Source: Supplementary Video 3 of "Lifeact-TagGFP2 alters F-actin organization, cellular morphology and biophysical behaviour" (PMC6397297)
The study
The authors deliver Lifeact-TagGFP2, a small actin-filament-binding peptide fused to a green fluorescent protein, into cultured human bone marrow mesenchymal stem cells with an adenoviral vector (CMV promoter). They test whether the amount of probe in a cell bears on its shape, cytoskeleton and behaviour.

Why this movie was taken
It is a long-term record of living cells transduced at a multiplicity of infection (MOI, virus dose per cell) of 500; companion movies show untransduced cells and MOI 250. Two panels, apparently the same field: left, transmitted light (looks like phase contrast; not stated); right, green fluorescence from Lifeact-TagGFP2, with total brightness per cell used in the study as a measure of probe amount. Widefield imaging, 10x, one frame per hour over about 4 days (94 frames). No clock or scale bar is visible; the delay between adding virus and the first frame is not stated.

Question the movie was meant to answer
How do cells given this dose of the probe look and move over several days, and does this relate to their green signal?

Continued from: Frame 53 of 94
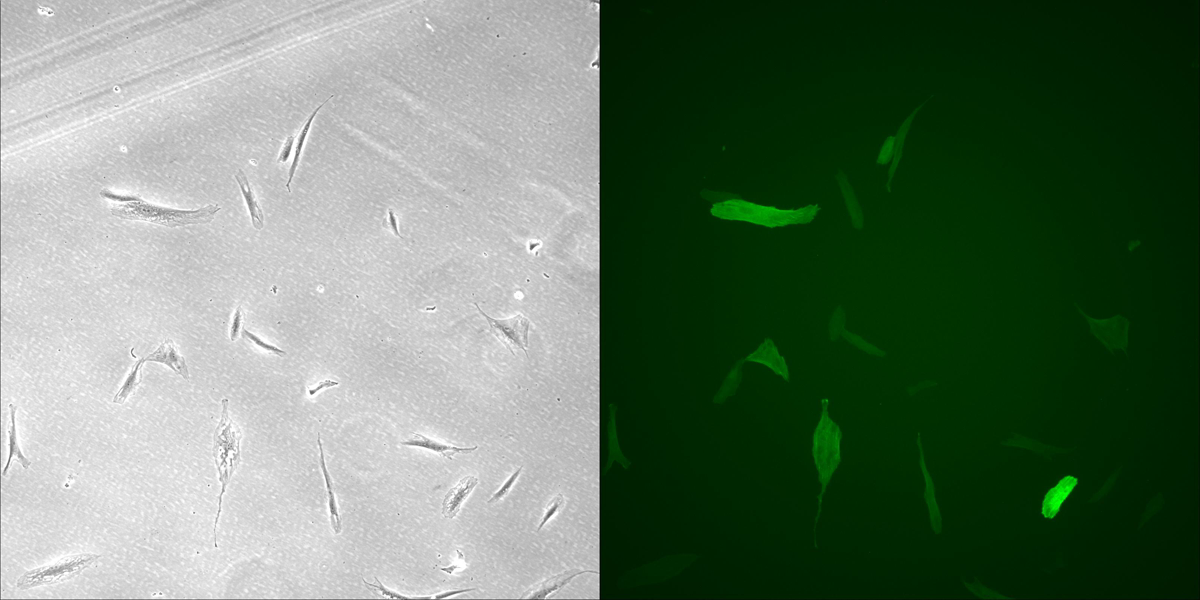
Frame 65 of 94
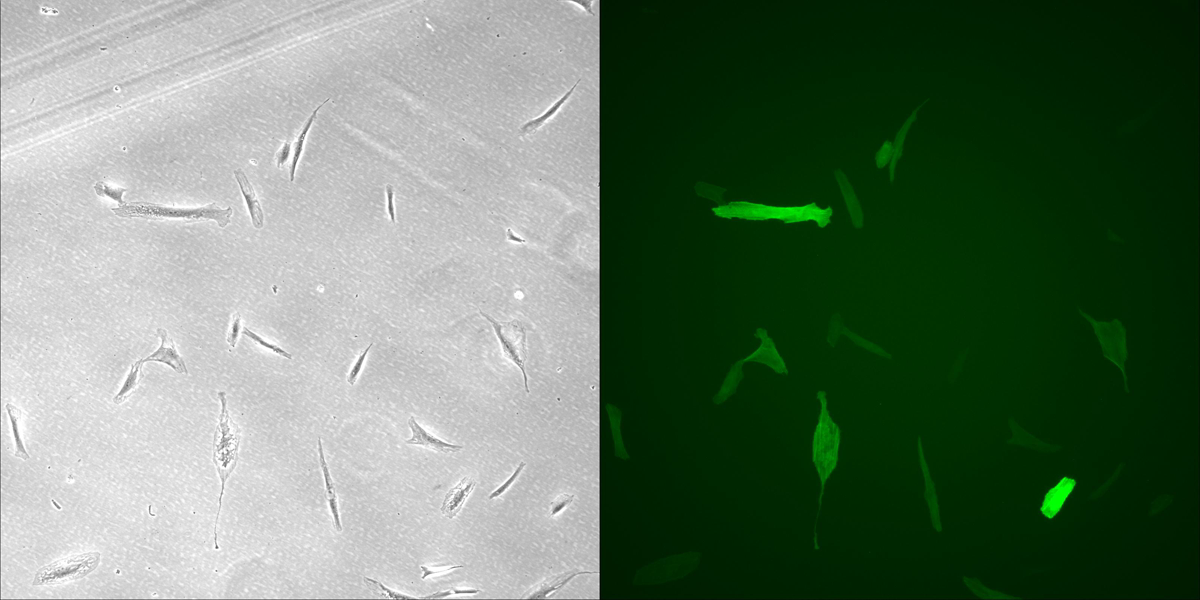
The strongly labelled cells can still build new protrusions, but these do not carry the cell bodies anywhere. The bright upper-left cell pushes out a narrow neck that swells into a ruffled, Lifeact-rich lobe near its neighbour, while its body narrows and stays put. The crescent raises a similar small lobe late in the interval, and the large lower spindle's knob extends slightly. Actin assembly at the edge therefore persists; weak traction or slow release of old adhesions could be what limits travel. The upper-left cell and the lower spindle each gain a further third or so of total probe. The brightest cell squares its outline in place, and over a quarter of its area is now clipped by the display, so its further rise is underestimated. The large cell on the right, now settled, nearly doubles its signal.

Weakly labelled cells convert protrusion into movement better. The central one, which earlier ended near its start, now advances about a body length through repeated shape changes, and a barely labelled spindle crawls in from the upper right. The dim partner at upper left pulls out from alongside its bright neighbour. This strengthens the association between high probe and low travel, but the dim central pair and several dim spindles remain equally still.

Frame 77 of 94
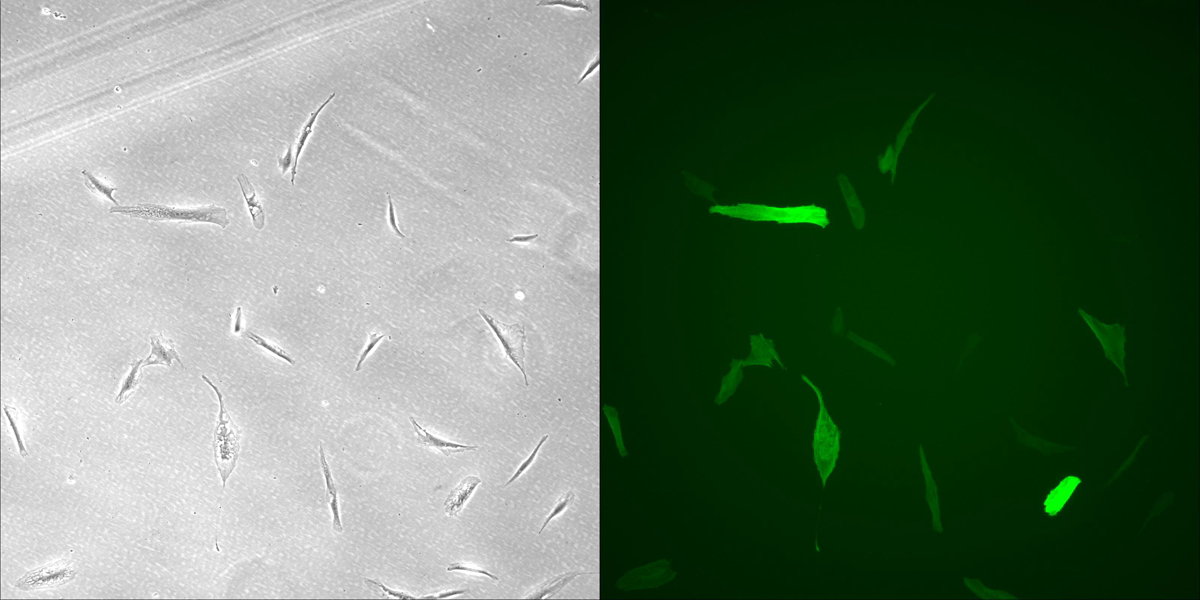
The large lower spindle is extending at one end while its opposite end stays anchored. Its upper knob lengthens over several hours into a curved neck toward the crescent, while the lower tail thins to a barely visible thread ending in a persistent Lifeact spot. The cytoplasm has probably drained from the tail while its end adhesion held, favouring slow rear release, although the body's small displacement also allows weak traction.

The bright upper-left cell takes its ruffled lobe back into a straight bar within about four hours, so that protrusion was never stabilised. The crescent opens a notch and sends out thin prongs without relocating, and its total probe slips by about a sixth while the upper-left cell and lower spindle still gain about as much. The brightest cell reshapes with only a slight shift. Actin assembly and contraction therefore continue at high probe levels, but yield little travel.

The barely labelled spindle at upper right reverses and crawls almost out of the field. Other weakly labelled cells shift modestly and the dim central pair barely moves, so the association with dose remains suggestive.

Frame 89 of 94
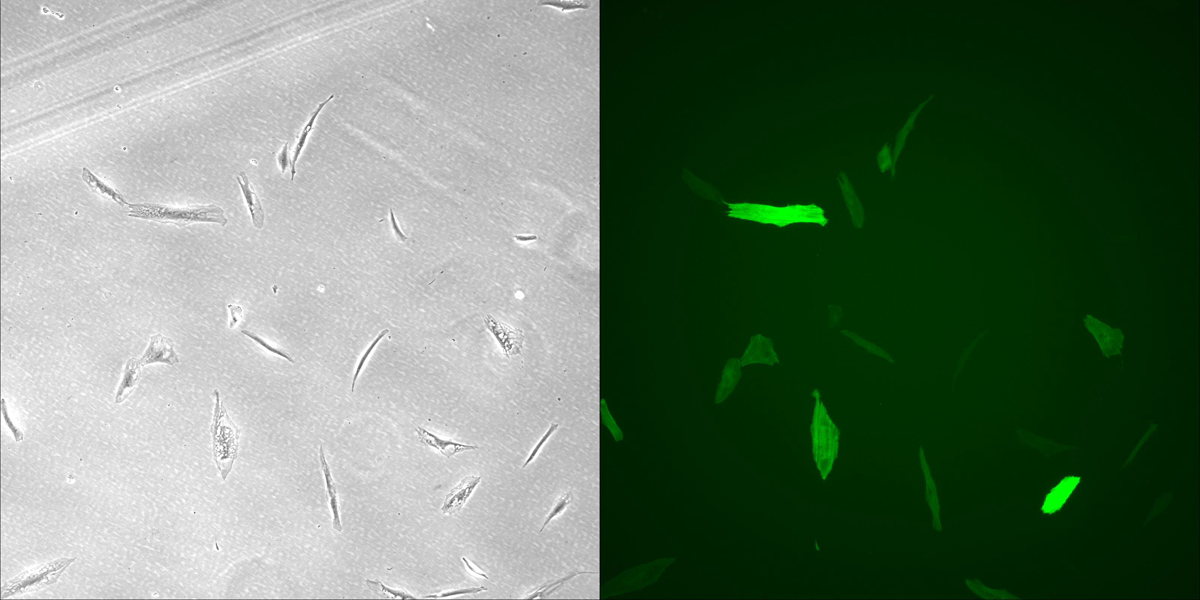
The strongly labelled cells are now mostly withdrawing protrusions, again without relocating. The large lower spindle holds its curved neck for about six hours, then pulls it back to a stub while its body stays put. Lengthwise Lifeact-rich stripes stand out more clearly, probably stress fibres bearing that contraction. The tail thread is no longer visible but its spot remains where it was, so it is now more likely a remnant left on the substrate than a working anchor. The bright upper-left cell draws in its left end and thickens, while its dim partner lengthens to touch it. The crescent loses its prongs.

Retraction is not confined to the highest probe. The large cell on the right, by now moderately labelled, pulls in its lower point, shrinks by about a quarter and fills with refractile vesicles; its total signal falls slightly as its surface brightens, so contraction concentrates existing probe. The vesicles could mark stress, though nothing here identifies them. A cell at the bottom without clear signal rounds up and re-elongates, with no division seen. The left-edge cell compacts, brightens and re-extends within about eight hours, with only a small rise in total signal. The dim cell right of centre doubles its length, so full spindle extension persists at low signal.

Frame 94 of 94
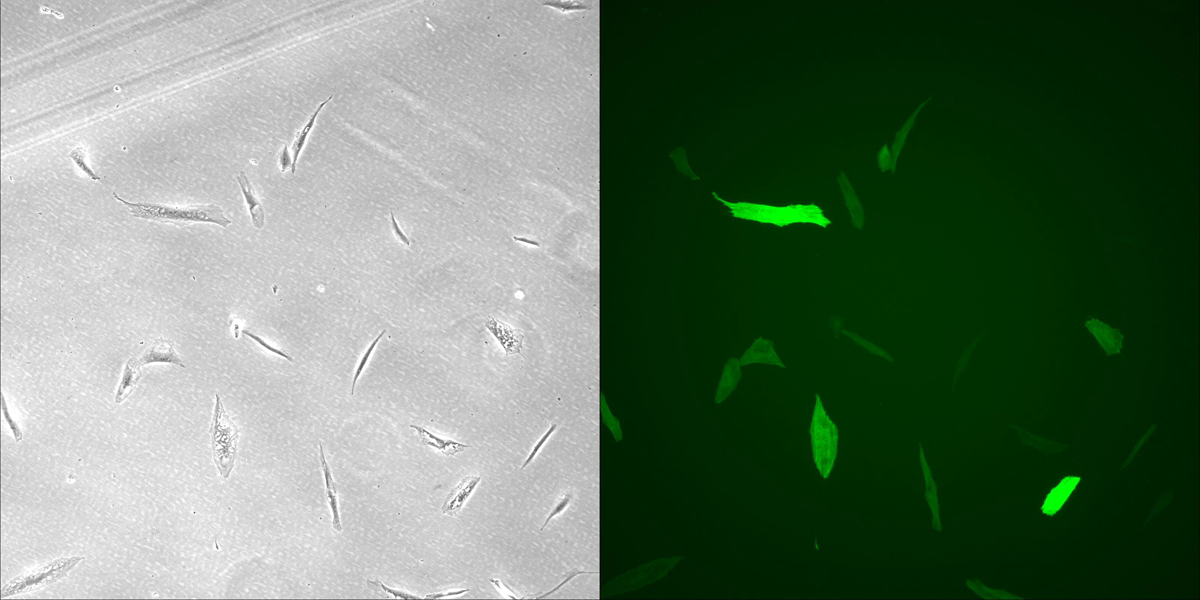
The bright upper-left cell is building a new protrusion without moving its body. Its dim partner breaks contact within the first hour, retracts into a compact form by about the third, then begins to lengthen again. As the partner withdraws, the bright cell grows a thin, Lifeact-positive process from the freed end. Lost contact may have permitted this outgrowth, but the timing alone cannot show it.

The large lower spindle draws its stub into a smooth taper. The spot below stays put, fitting a substrate remnant. The brightest cell hardly changes. By contrast, a small cell without clear signal near the bottom shifts about its own length in an hour while rounding, then re-elongates.

Over the whole record, the strongest signals accompany persistent edge remodelling but little travel, in only about three cells. The crescent now shows only moderate signal, so I would no longer count it among the brightest. Several dim cells are equally still, so a dose effect is plausible, not established.

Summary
Mesenchymal stem cells move by coupling actin assembly at protrusions with actomyosin contraction and release of adhesions. Times are nominal: imaging paused between frames 25 and 26, probably for half a day or more, and the companion movies break at the same frame. At the start, about twenty sparse cells showed almost no Lifeact-TagGFP2. By about 9 h (frame 10) several were weakly positive, and by 24 h (frame 25) most were detectable. Unequal vector uptake probably explains the spread. Over that first day most cells crawled, repolarised and exchanged contacts, whether or not probe was detectable.

From frame 32, most cells kept remodelling but travelled less. Probe kept rising in three: the lower right cell became the most intense, reaching display saturation, the upper-left cell held the largest measured total, and the large lower spindle gained about fivefold after the break. From frame 65 to 94 they extended or withdrew lobes, necks and tails while their bodies stayed nearly in place. Lengthwise Lifeact stripes in the spindle, probably stress fibres, became clearer. Some weakly labelled cells still crawled or cycled between rounding and elongation.

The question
The movie answers partly. Cells with weak or moderate signal keep varied, mostly elongated shapes, and several crawl. The three brightest are a block, a long bar and a broad spindle. All are wider than the dim spindles, but they were already so just after the break, at much lower signal. They share low net travel with active edges. Yet the lower right cell had settled by frame 18, at about a tenth of its final intensity, and several dim spindles are equally still. The lower spindle is probably the ruffling cell that crawled fastest on day one, before it was clearly labelled.

Comparing fields, median six-hour travel falls by about half in the untransduced movie, to about a sixth at MOI 250 and a tenth at MOI 500. This order fits an effect of probe or virus on motility, but one field per dose, differing density and few bright cells cannot establish it or separate the two.

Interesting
Cells slow even without virus, so part of the slowing is not due to probe; crowding, ageing medium or light are possible. The greater slowing at MOI 500 could be probe or viral load. I am fairly sure of the slowing, not the cause. Track matched empty-vector and unilluminated cultures.

Refractile vesicles fill the large lower spindle from about frame 49, the lower right cell later and the right-hand cell by frame 94, but also appear in one weakly labelled cell. Untransduced cells at frame 94 look smoother and more slender, many with long thin tails. Stress or viral toxicity could explain this; confidence is moderate. Stain lysosomes and lipid, with empty vector.

The crescent was among the brightest cells at frame 32, then lost about 40% of its early total by 94 while its touching partner rose over threefold, without visible division. Probe turnover or falling transcription could contribute; uniform bleaching fits poorly. I am fairly sure of the dimming. Measure vector-genome and transcript counts per cell.

